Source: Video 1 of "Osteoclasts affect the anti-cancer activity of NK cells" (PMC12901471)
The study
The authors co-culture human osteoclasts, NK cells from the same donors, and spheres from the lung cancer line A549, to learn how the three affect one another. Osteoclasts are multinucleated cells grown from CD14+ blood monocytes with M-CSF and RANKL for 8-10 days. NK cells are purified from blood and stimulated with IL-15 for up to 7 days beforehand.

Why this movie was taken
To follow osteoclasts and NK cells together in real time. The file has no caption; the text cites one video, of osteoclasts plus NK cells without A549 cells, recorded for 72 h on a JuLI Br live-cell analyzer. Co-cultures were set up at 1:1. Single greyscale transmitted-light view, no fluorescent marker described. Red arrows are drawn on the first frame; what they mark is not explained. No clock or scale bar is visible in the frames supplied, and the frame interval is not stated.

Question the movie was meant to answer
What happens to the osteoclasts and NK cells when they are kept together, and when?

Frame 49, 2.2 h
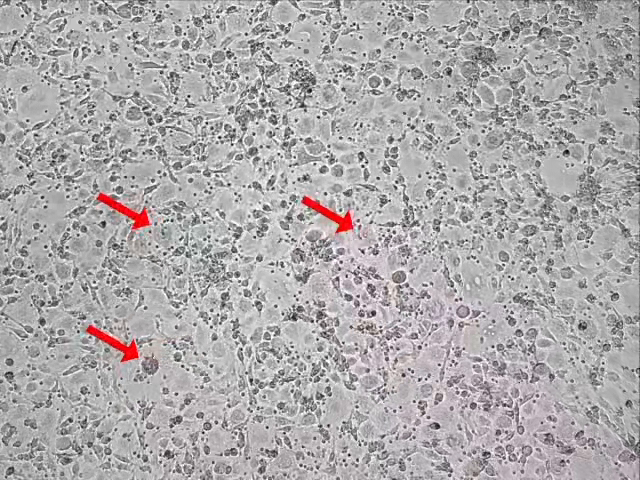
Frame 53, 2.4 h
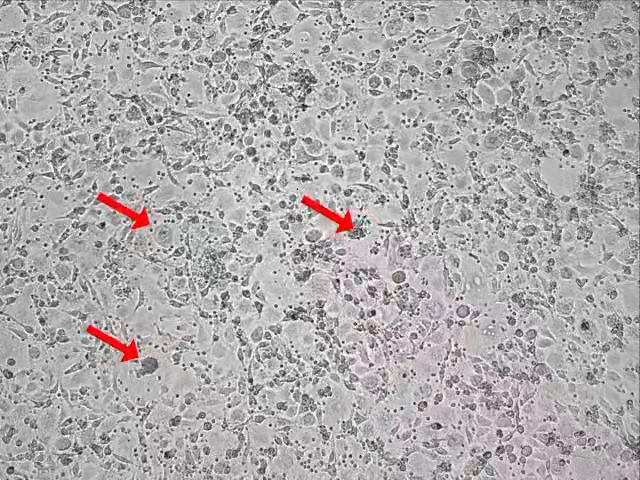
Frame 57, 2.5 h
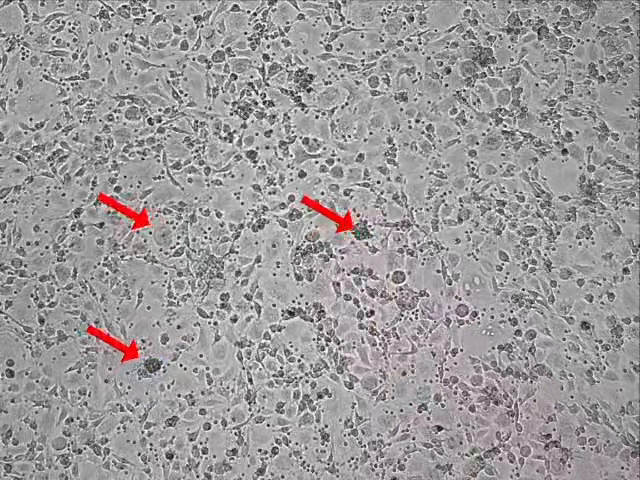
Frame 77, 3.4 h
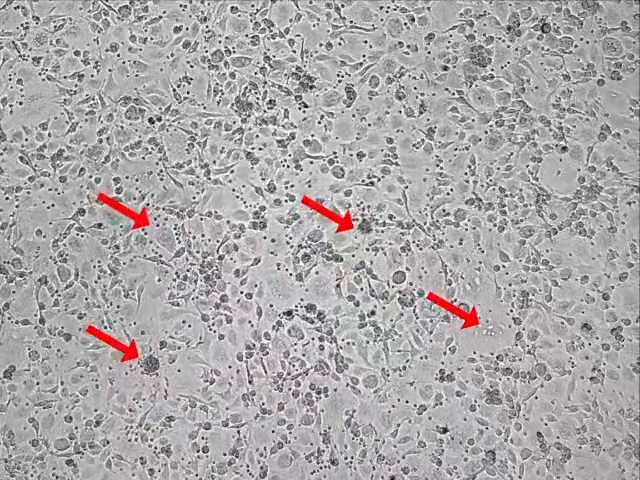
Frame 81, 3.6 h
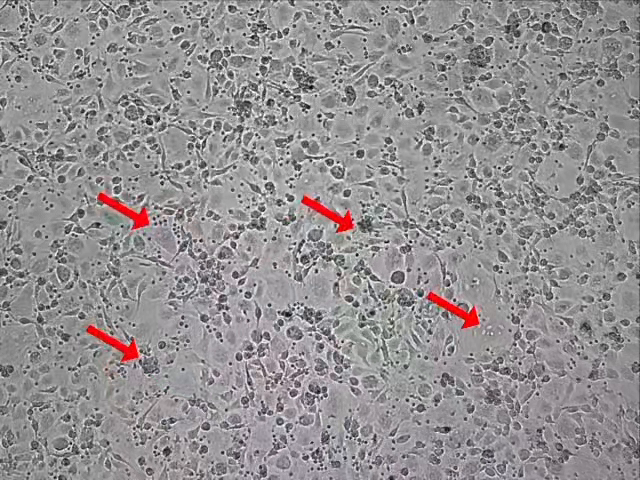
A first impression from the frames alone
Osteoclast-like cells die in two steps: contraction within minutes, then an intact dark body that falls apart only hours later. Seen: thin flat cells at separate sites become compact dark granular bodies within a few frames (about 2.0, 2.3, 4.9, 8.2, 10.8 and 28.5 h). Most then stay compact for about 1 to 5 h before paling, blebbing or scattering. Established: cytotoxic lymphocytes and spontaneous apoptosis can both cause retraction followed by secondary membrane failure. Inference: a fast loss of adhesion is separated from a slow, variable membrane failure, and the surrounding macrophage-like cells do not promptly clear the body. The delay varies several-fold between cells, and neither that spread nor the poor clearance is explained by the background.

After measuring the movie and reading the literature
Osteoclasts snap shut, then disintegrate hours later
In one culture of bone-resorbing cells and natural killer cells, seven of eight followed large cells shrank into dark balls within about 10-30 minutes and broke up only about one to five hours later, a familiar dying sequence whose trigger the movie cannot identify.

First, what could not be tested: there is no dye, no caspase reporter, no cell-type stain and no osteoclast-only movie. Cause, membrane failure and cell identity are therefore inferred.

The sequence itself is real. At the lower-left site a broad thin cell is flat at frame 43, a granular patch with retraction strands at 46, and a compact dark ball on bare substrate by 49-55. The right-hand cell does the same over frames 178-187 and the left-edge cell over 238-244. In all, seven of eight followed cells collapsed within two to four sampled steps, about 10-30 min if the file spans 72 h. Onsets are asynchronous, neighbours do not change and jitter is at most 1.5 px. At five of the seven the flat outline clearly vanishes; the middle and upper-left sites lie among small cells and are weaker.

The dense bodies lasted about 1.2 to 4.9 h, or 1.2 to 3.5-4.5 h in the five clear cases. All seven then paled, blebbed or scattered and none was seen to re-spread. Two of seven showed blebs and a clear balloon. The eighth, the large cell at 28-30 h, drew in over about 0.8 h, never became very dark and scattered abruptly.

Retraction, condensation and later ballooning are what apoptosis followed by secondary necrosis looks like, and the 3-day Annexin V and PI data in Figure 2 agree. NK cells may be the trigger, but osteoclasts alone are about 20% Annexin V positive, osteoclasts on plastic often die (PMC10703810), and two of the cells carried few small round cells just before collapse. Poor clearance is not general: one body was almost gone by frame 220.

The paper reports apoptotic loss but gives no single-cell timing in the text read, and says death was mainly at 48-72 h. On the assumed clock four of six arrowed cells are marked in the first 10 h and none after 49 h. The clock is unverified, my detector lost sensitivity late, and looser settings gave uninspected late hits, so late death is not excluded. Figures 3-7 were not opened.

Staged, variable target death under NK attack is known in other cells (PMC2980494). What is left is a measured interval in seven cells from one field: a new case of a familiar kind.

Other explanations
1. Spontaneous, plating or cytokine-change apoptosis independent of NK cells (about 40-45% as trigger of most of these deaths). For: about 20% Annexin V+ in osteoclasts alone; osteoclasts on plastic die often (PMC10703810); few small cells on two of the cells before collapse. Against: more Annexin V and fewer osteoclasts with NK cells (Figures 1, 2). Undecidable without a control movie.

2. Lytic NK killing with early permeabilisation (about 10%). For: swelling and bursting is a described NK kill form (PMC2980494). Against: all 7 bodies stay dense for an hour or more. Not excluded without dye.

3. Reversible rounding or fission (about 3%). PMC3349023 describes rounded, partly detached osteoclasts that reattach. Against: 0 of 7 re-spread.

4. Small cells clustering over a still-flat osteoclast: under 3% for the 5 clear sites; about 15-20% for the middle and upper-left sites, which lie among small cells.

5. Video artefact (under 2%): asynchronous onsets, no jitter. Playback speed is unproven and affects absolute times only.

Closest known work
Nearest opened: PMC2980494 (passages): human NK cells against HEK 293T; fast death (swelling, bursting) and slow death (partial calcein loss then slower leakage, about half with blebbing, one example over about an hour). Same: staged, variable target death by time-lapse. Differs: target cell; dye was used; leakage begins early.

PMC12901471 (source, opened): same culture; osteoclast loss and Annexin V+/PI-low at 72 h; no single-cell kinetics; claims late death.

PMC10703810 (passages): time-lapse mouse osteoclast apoptosis with caspase-3/7 reporter; frequent death on plastic. Differs: no NK cells; no collapse-to-break-up delay in the passages read.

PMC3349023 (passages): live osteoclast fission and reversible apoptotic-looking rounding. Differs: 0 of 7 recovered here.

PMC1828617: opening of abstract only. Feng et al. (ref. 19 of the source, IL-15 NK cells and osteoclast apoptosis): known only through the source, not opened.

LEFT AS NEW: only the measured interval, about 1.2-4.9 h in 7 cells, for human osteoclast-like cells beside NK cells.

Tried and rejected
Measurements that went against the reading or a stronger one:
- First traces at lower left and middle were contaminated by the drawn arrows; redone masked.
- The dark-body detector found only 3 of the reader's 6 sites; it missed middle, left edge and large. Its 7 strict hits were 3 known, 2 new and clear, 1 ambiguous (621,221), and 1 single-voxel hit near (266,307) not inspected.
- Death-rate curve: strict hits were all before frame 220, but looser settings gave 16 and 38 hits, some late (per 200 frames 10,1,1,0,2,0,1,1 and 14,1,1,0,4,5,10,3), not inspected by eye. Usable flat area fell from 0.57 to 0.18; recall of an injected copy of the right-hand event fell from 0.81 to 0.42, and of the two shorter events was 0.007 or less throughout. So no claim that deaths stop.
- The large cell is slow and not dark; its D trace shows no clear step.
- Late arrowed cell (frames 901-1080): no fast collapse into a dark body. Thus of six arrowed cells, four show the sequence, one partly, one not.
- Slow clearance as a rule: rejected.
- Debris calls at upper left and lower left cannot separate fragments from live small cells.

